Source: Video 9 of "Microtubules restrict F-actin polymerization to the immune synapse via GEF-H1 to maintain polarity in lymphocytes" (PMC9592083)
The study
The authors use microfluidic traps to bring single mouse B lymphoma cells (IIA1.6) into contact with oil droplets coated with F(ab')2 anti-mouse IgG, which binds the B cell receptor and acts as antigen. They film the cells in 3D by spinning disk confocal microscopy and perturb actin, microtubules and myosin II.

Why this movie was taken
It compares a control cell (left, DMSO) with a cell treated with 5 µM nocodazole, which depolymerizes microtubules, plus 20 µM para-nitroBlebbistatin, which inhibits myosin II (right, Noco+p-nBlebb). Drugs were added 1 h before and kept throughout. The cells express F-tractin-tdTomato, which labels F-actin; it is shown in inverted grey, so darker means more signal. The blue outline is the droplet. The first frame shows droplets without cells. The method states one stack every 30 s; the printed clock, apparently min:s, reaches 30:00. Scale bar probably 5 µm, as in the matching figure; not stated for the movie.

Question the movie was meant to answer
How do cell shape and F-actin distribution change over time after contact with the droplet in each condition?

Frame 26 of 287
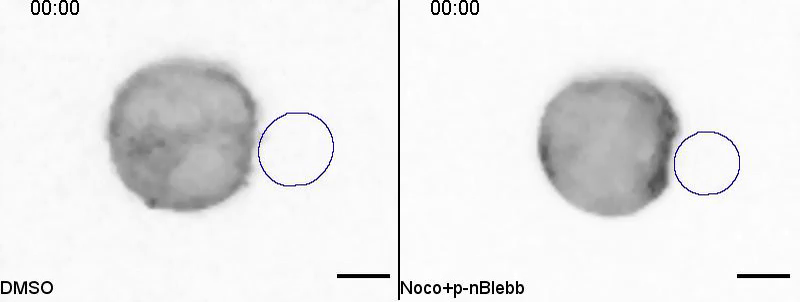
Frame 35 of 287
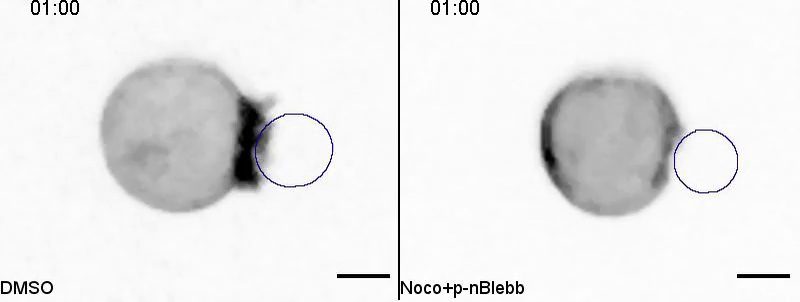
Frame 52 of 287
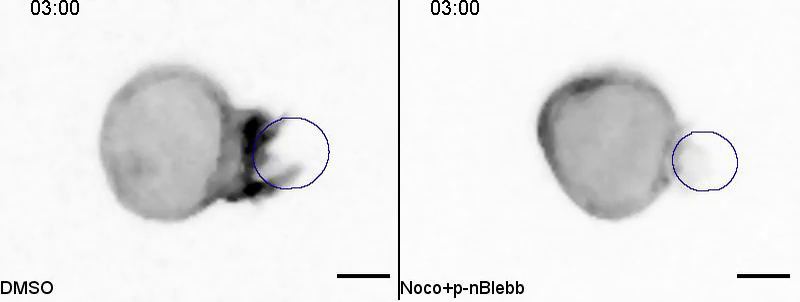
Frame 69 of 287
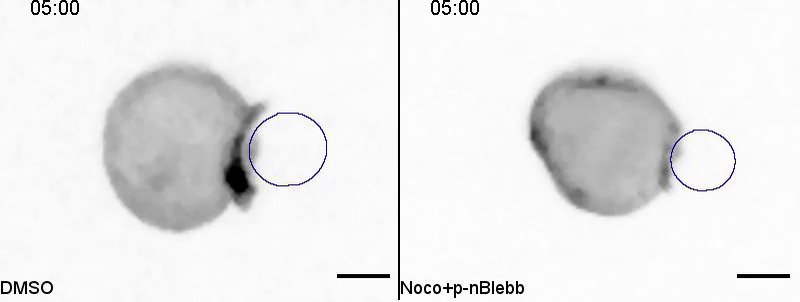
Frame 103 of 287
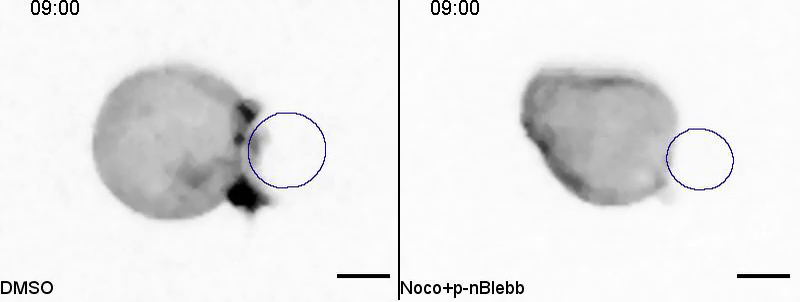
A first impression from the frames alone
Antigen-facing cortex starts F-actin-rich, then seems excluded from the cortical waves. Seen: at 00:00 a thick F-actin band faces the droplet. By 01:00 the strongest crescent is at the opposite pole, and after that strong bands stay on the rear and flanks. Flank bands can pass mid-body (28:00, 29:00), but the front third keeps only faint, brief foci. Inference: receptor signalling at the contact might suppress Rho-type excitation locally or make that cortex refractory, so the waves are confined by antigen and are not simply mislocalized. Alternatively, the opening reversal is half a cycle of a wave already running, and front geometry or contact with the trap excludes it later.

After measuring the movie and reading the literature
Antigen side loses actin in drug-treated B cells
In the two filmed B cells lacking microtubules and myosin activity, actin first gathers where the cell meets antigen and then leaves that side for the sides and back; why it leaves is not known.

The tests that would decide the cause could not be run: no treated cell is filmed before contact, on BSA droplets, or with nucleus and actin together. What follows is an observation with an untested cause.

In the treated cell the rim facing the droplet is brightest for two time points (2.12 times interior). At 01:00 the maximum is at the opposite pole; the front then falls over about five minutes to interior level and stays there (0.97-1.00). The DMSO cell, measured identically, keeps its maximum at the front in 97% of time points. The treated flanks alternate with a 2-2.5 min period, in this one cell; travelling waves are not proven. The rear was already bright at 00:00, and weak front foci last to about 5 min.

The early band and its loss occur in 2 of 2 cells given both drugs (Videos 9, 10), but in neither of two nocodazole cells (Videos 6, 8). A late poor front occurs in 3 of these 4; the RhoA WT plus nocodazole cell fails.

The first reader proposed that receptor signalling silences local cortex. The quiet arc, about 160°, is much wider than the 5 µm contact, and fixed nocodazole synapses keep an actin ring and, on average, a front peak, though without the myosin inhibitor. Video 10 is mixed. Most of the cortex towards the second droplet stays bright (1.4-1.9), but the spot nearest that contact reads 1.06. Signalling therefore remains possible.

I lean, at about 45%, towards cell organization. Without microtubules the nucleus stays against the droplet in Video 5 (gap about zero; control 42 px) and in Fig 5B. In the target cell the dim interior moves towards the droplet as front actin falls (r=-0.71), but this proxy depends partly on actin brightness, the changes are simultaneous, and when the core moves back near 15 and 24 min the front recovers only slightly. The opening band may be the normal synaptic burst or half a cycle of an oscillation already running.

The source paper shows the front band and later rear actin (Fig 7E) and plots distant actin maxima (Fig 7I); the passages read do not describe the loss, the lasting sector or the alternation. PMC2808253 (opened) reports unstable polarity in nocodazole-treated T cells and cites a 1989 paper titled on cortical oscillation without microtubules, which I could not open. This is a new case of a known kind, in two cells.

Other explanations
1. Antigen signalling suppresses the contact cortex (about 25%). FOR: the front empties after contact in 2 of 2 Noco+p-nBlebb cells; DAG signalling is somewhat more sustained under nocodazole. In the only Video 10 frame without the droplet channel (05:00), the rim spot closest to where the second droplet had been lies at about (499,107) and reads 1.06, between neighbours of 1.59 and 1.87. This is compatible with a local dip at the second contact and counts against my main reading; the droplet position in that frame is interpolated and it is one sample. AGAINST: the wide poor sector occurs only on the first droplet's side (rim 0.74-1.03 from -90° to 30°), while the second side is mostly 1.4-1.9; 4 of 4 control cells with the same antigen keep front actin; nocodazole synapses on average keep an actin ring and front peak. These averages lack p-nBlebb, so they do not exclude it.
2. Oscillation already running, the opening reversal being half a cycle (about 20%). FOR: period 2-2.5 min, front-to-rear change in 1 min, bright rear at 00:00. AGAINST: Video 10 starts with a band at the first contact too (1.98, 2.29, 1.95, then 1.48, 1.21, 1.09, 0.96), resembling the normal burst. No pre-contact frame, so not excluded.
3. Shape, trap wall or thin tapered tip dims the front (about 10%). FOR: front narrows later. AGAINST: the fall occurs by 3-6 min at aspect ratio 1.10-1.12.
4. Bleaching, drift, repeated frames or outline: unlikely; interior 70-77 units, outline masked, repeats removed.

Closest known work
PMC9592083 (source, opened): mislocalized actin in Noco+p-nBlebb cells, drawn and plotted. Left as new: early band lost in minutes, lasting poor front sector, flank alternation.
PMC2808253 (opened in passages): nearest other paper. T cells in nocodazole lose stable polarity, blebbistatin does not restore it, and RhoA/pERM cluster in small patches. Same: unstable, focal polarity without microtubules. Differs: chemokine, no antigen contact, no periodic actin map. Its reference list names Bornens, Paintrand and Celati 1989, titled as periodic oscillatory activity of the lymphoblast cortex without microtubules; not found in the search, not opened, title only. Alternation itself is therefore probably known.
Abstract openings only: PMC5762918 (stimulation-dependent cortical waves in immune cells), PMC8484676 (coexisting Rho wave domains in starfish oocytes), PMC7890359 (synaptic F-actin rises then falls in the centre; like the early rise and loss, but local to the contact).

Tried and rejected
Ten panels from Videos 6-9 were measured with one script. Results against a general rule: RhoA WT+Noco front 1.36-1.56 about equals rear; RhoA CA cell 1 has its maximum at the front in 91% of time points; RhoA CA cell 2 has only a mild deficit (front 1.37-1.65, rear 1.47-1.76) though its maximum is never within 40°; RhoA DN+Noco keeps front actin about 20 min. Video 6 Noco has no dominant early front band. Coarse: Video 7 fits found 48-58 time points. Micrometre distances printed in a check used 9.6 px/µm; the bar gives 10.6, so multiply by 0.91. Front-flank and front-rear correlations are weak (-0.2 to 0.3), so no evidence of bursts entering the front. Red-minus-green at Video 10 contacts is corrupted by the grey antigen overlay where they overlap. My earlier statement that the second contact in Video 10 stays actin-rich was too strong and is withdrawn: most of that side does, the spot nearest the contact may not.

